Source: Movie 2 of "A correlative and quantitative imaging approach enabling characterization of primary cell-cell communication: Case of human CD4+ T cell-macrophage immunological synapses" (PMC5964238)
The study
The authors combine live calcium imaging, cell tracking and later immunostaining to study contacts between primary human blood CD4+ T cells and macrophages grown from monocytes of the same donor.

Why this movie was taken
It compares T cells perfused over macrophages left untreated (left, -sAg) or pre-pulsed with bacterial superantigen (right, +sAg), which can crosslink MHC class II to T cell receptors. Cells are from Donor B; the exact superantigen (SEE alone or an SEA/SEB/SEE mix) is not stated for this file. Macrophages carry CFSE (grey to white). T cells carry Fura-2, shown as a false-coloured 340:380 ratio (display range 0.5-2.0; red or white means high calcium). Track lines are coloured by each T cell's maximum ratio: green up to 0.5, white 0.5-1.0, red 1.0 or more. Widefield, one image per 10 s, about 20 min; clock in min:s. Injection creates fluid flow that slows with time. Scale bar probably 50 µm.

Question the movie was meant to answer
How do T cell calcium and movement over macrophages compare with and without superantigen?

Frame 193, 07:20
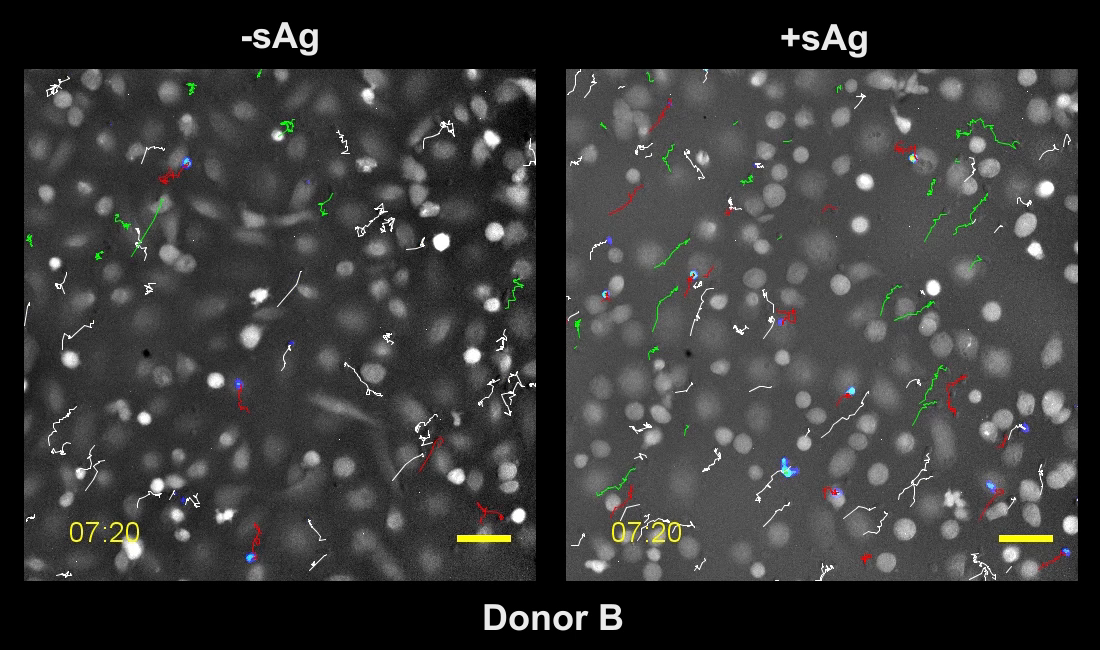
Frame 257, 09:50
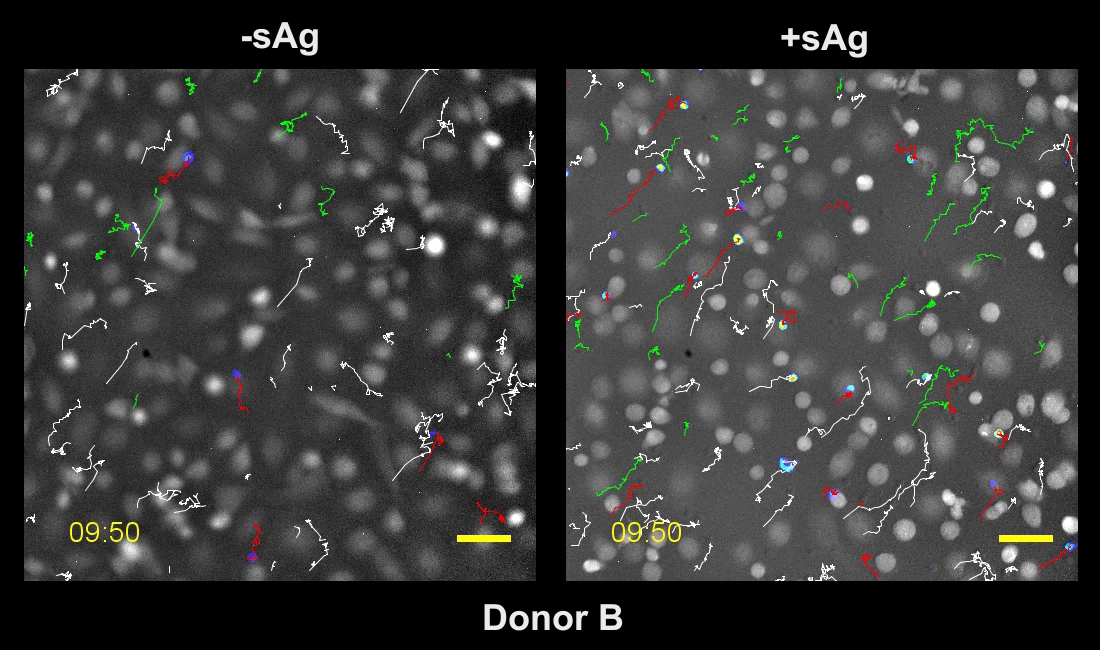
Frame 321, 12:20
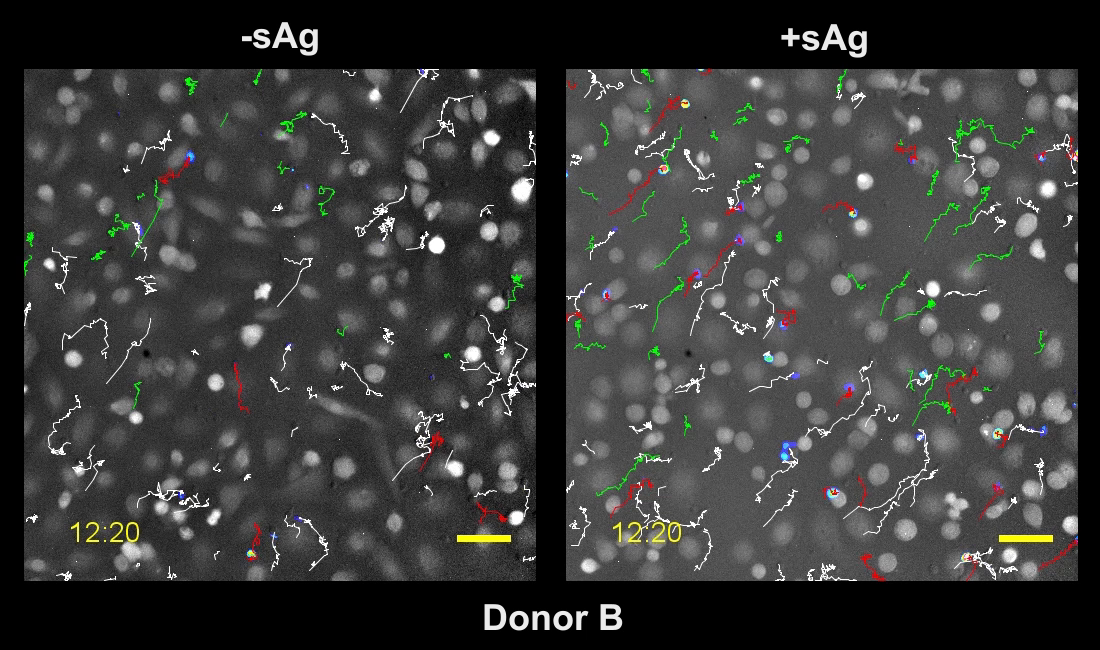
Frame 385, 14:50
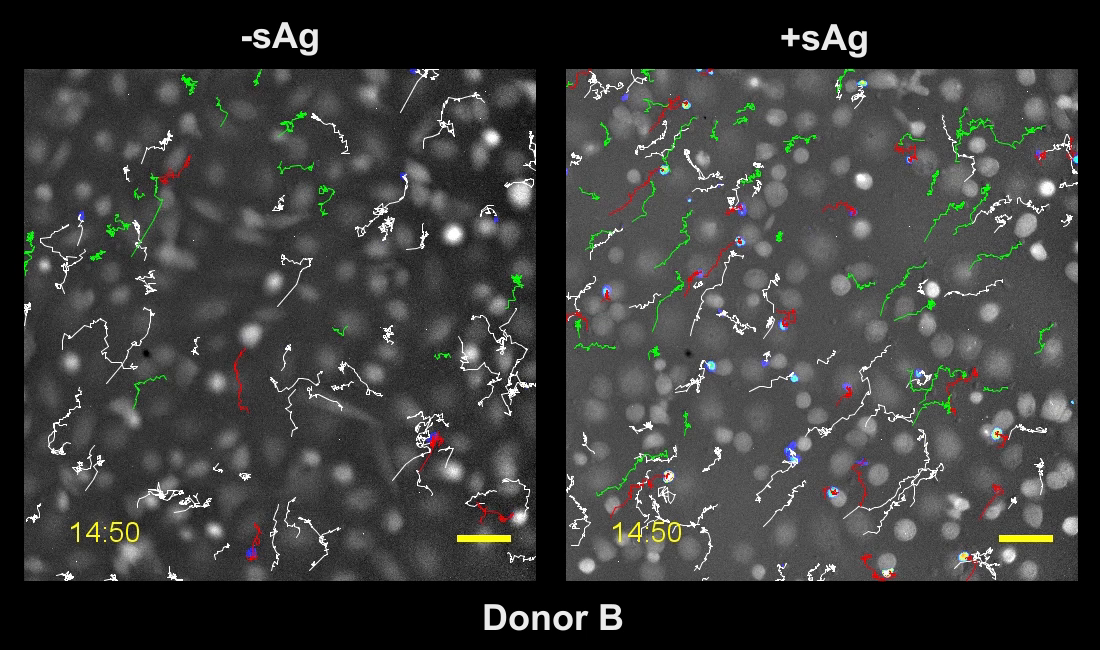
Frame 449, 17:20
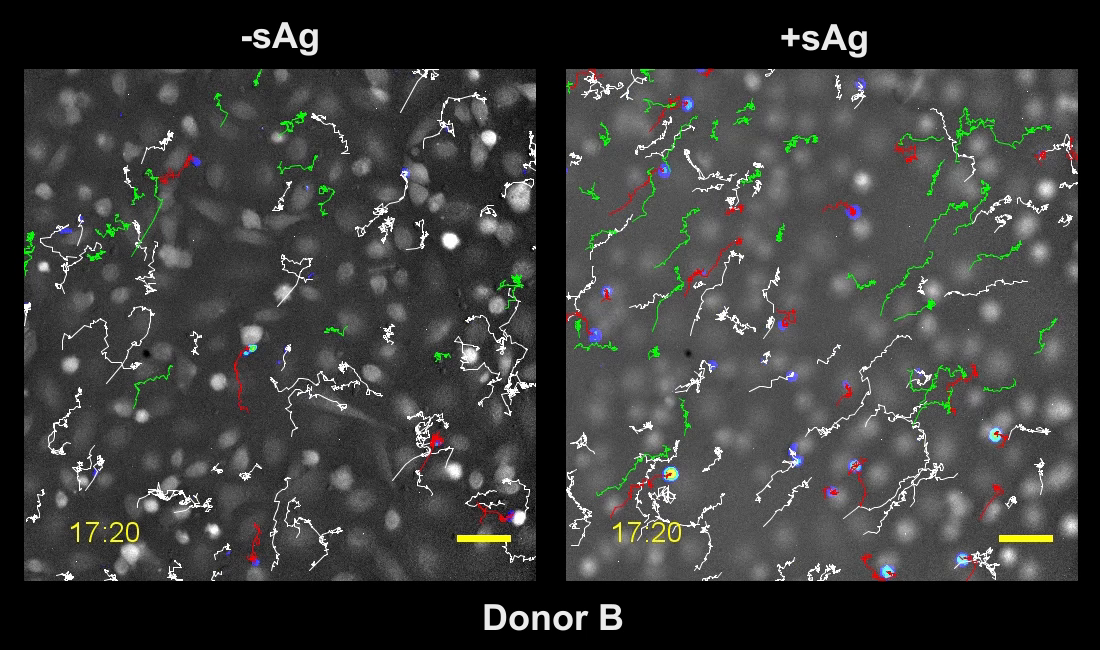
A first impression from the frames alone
Without superantigen, the longest or repeated T cell calcium responses are often beside the few compact, CFSE-bright macrophages. Frames: the lower-right T cell stays at one bright compact macrophage from about 05:30 to the end and is raised many times (for example 06:40, 07:50, 09:00, 11:10, 14:00-14:30). The docking T cell has its longest rise (15:50-17:20) only at the edge of another bright cell. A third is raised beside a bright cell at 06:40. Most macrophages in this field are dim and spread. Inference: compact bright macrophages may be a distinct state (less spread, higher MHC II or ligand, stressed or dying and releasing ATP) that signals to T cells without added antigen. Two other untreated responders sit by dimmer cells, so this is a bias at most, and bright cells make contacts easier to notice.

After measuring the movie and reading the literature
No clear calcium bias toward bright macrophages
Without superantigen, two active T cells do sit beside very bright, compact macrophages, but the lean toward such cells rests on a single macrophage and does not repeat in two other donors, although too few events exist to rule out a moderate effect.

The tests of cause cannot be run on this movie: it carries no marker of MHC II, adhesion ligands, viability or ATP. The test of association could be run, and it does not show the proposed bias, though with few events.

The named T cells exist. One near the lower right flickers from about 05:30 until near the end and becomes pressed against one of the brightest macrophages. Another docks under a bright cell and stays raised from about 14:30, peaking at 16:20-17:20. The third is a three-sample flicker across a gap. Both docked cells had been raised before touching the bright macrophage; the second had an equally long episode over a very dim one.

In the untreated Donor B field, 22 macrophages had at least one minute of T cell calcium nearby: 5 of 26 bright and 17 of 143 others. Of the three longest responders, one is at a bright macrophage; the others are at middling ones, one a grey, elongated cell. T cells were raised for about 0.20 of contact time at dim, middle and bright cells, against 0.08 away from macrophages. So the measure sees contact, but precision is low: the bright-to-other ratio is 1.00 (interval 0.20-2.29), or 1.69 (0.31-4.45) when likely false tracks inside macrophages are dropped. Two position tests lean toward bright cells at p=0.08. These are against my reading. The lean depends on one macrophage: without it the values become 0.96 and 1.05. Neither of the two other donors shows it; Donor A has too few events to count strongly.

The simplest account, inferred, is that rare antigen-free calcium rises happen at macrophage contacts of every brightness, and the striking cells drew the eye. A moderate bias, or a strong effect confined to very rare macrophages, is not excluded. CFSE light reaching the calcium images through the shared emission filter is possible and was not measured.

The source paper already reports antigen-free responses: 23% transient and 5% low among 768 untreated T cells (Fig 3D), and untreated cells above ratio 1 in Figs 2C and S1. Its 13 analysed measures describe the T cell only (Fig 5). The nearest outside paper opened, PMC3784497, reports weak spontaneous pulses in about 20% of naive T cells on non-stimulating presenting cells. Nothing new is established beyond this.

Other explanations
1. Compact bright macrophages are a distinct signalling state: about 6%. For: the lower-right cell, the p=0.08 lean, wide intervals. Against: dependence on one macrophage, no repeat in 0 of 2 donors, rises before contact.
2. A moderate brightness or position bias of other origin, such as capture or longer contact at rounded, taller cells: about 9%. For: bright cells hold 95 of 433 near-macrophage track minutes. Against: 38 of those 95 vanish when spots inside macrophages are dropped, so much of it is segmentation error.
3. Optical contribution: about 10%. 340, 380 and 485 nm images share one 510-560 nm filter, so CFSE light may alter the ratio at bright rims, in either direction; the direction was not measured because raw channels are not available. Against as main cause: blobs follow T cell tracks and rise before contact.

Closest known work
PMC5964238 (source; passages, Figs 1-6 and S1-S3 opened): same cells, transient and low calcium without superantigen; no sorting by macrophage.
PMC3784497 (passages opened): nearest outside paper. About 20% of naive T cells give short weak spontaneous pulses on non-stimulating presenting COS-7 cells. Same: antigen-free weak pulses on a presenting cell. Differs: T cell and presenter type, no comparison of presenter states.
PMC3530030 (review, passages opened): tonic self-MHC signalling from dendritic cells; states that macrophages do not promote T cell antigen sensitivity; cites Revy 2001 on antigen-independent synapses (not opened).
PMC4245916 (search opening only, not opened): purinergic signalling in macrophages.
Left as new: nothing demonstrated. The brightness link was not found in 5 searches, but it is not established here either.

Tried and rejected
A check crashed and a check returned nothing; neither is used. A check's exposure mistook saturated pixels for white tracks; rebuilt in a check, and rechecked in a check by dropping small white spots inside macrophages. That last step moved the main estimate from 1.00 to 1.69, so my first statement of a flat rate was too strong and is withdrawn as proof of equality. Compact-only subset, rank correlation, random shifts, permutation and leave-one-out: no significant excess. Larger macrophages in Donor B -sAg had more nearby calcium (rho 0.21, p=0.008), not corrected for size, not claimed. Cannot be run here: MHC II, ICAM-1, viability, ATP blockade, raw 340/380 bleed-through.

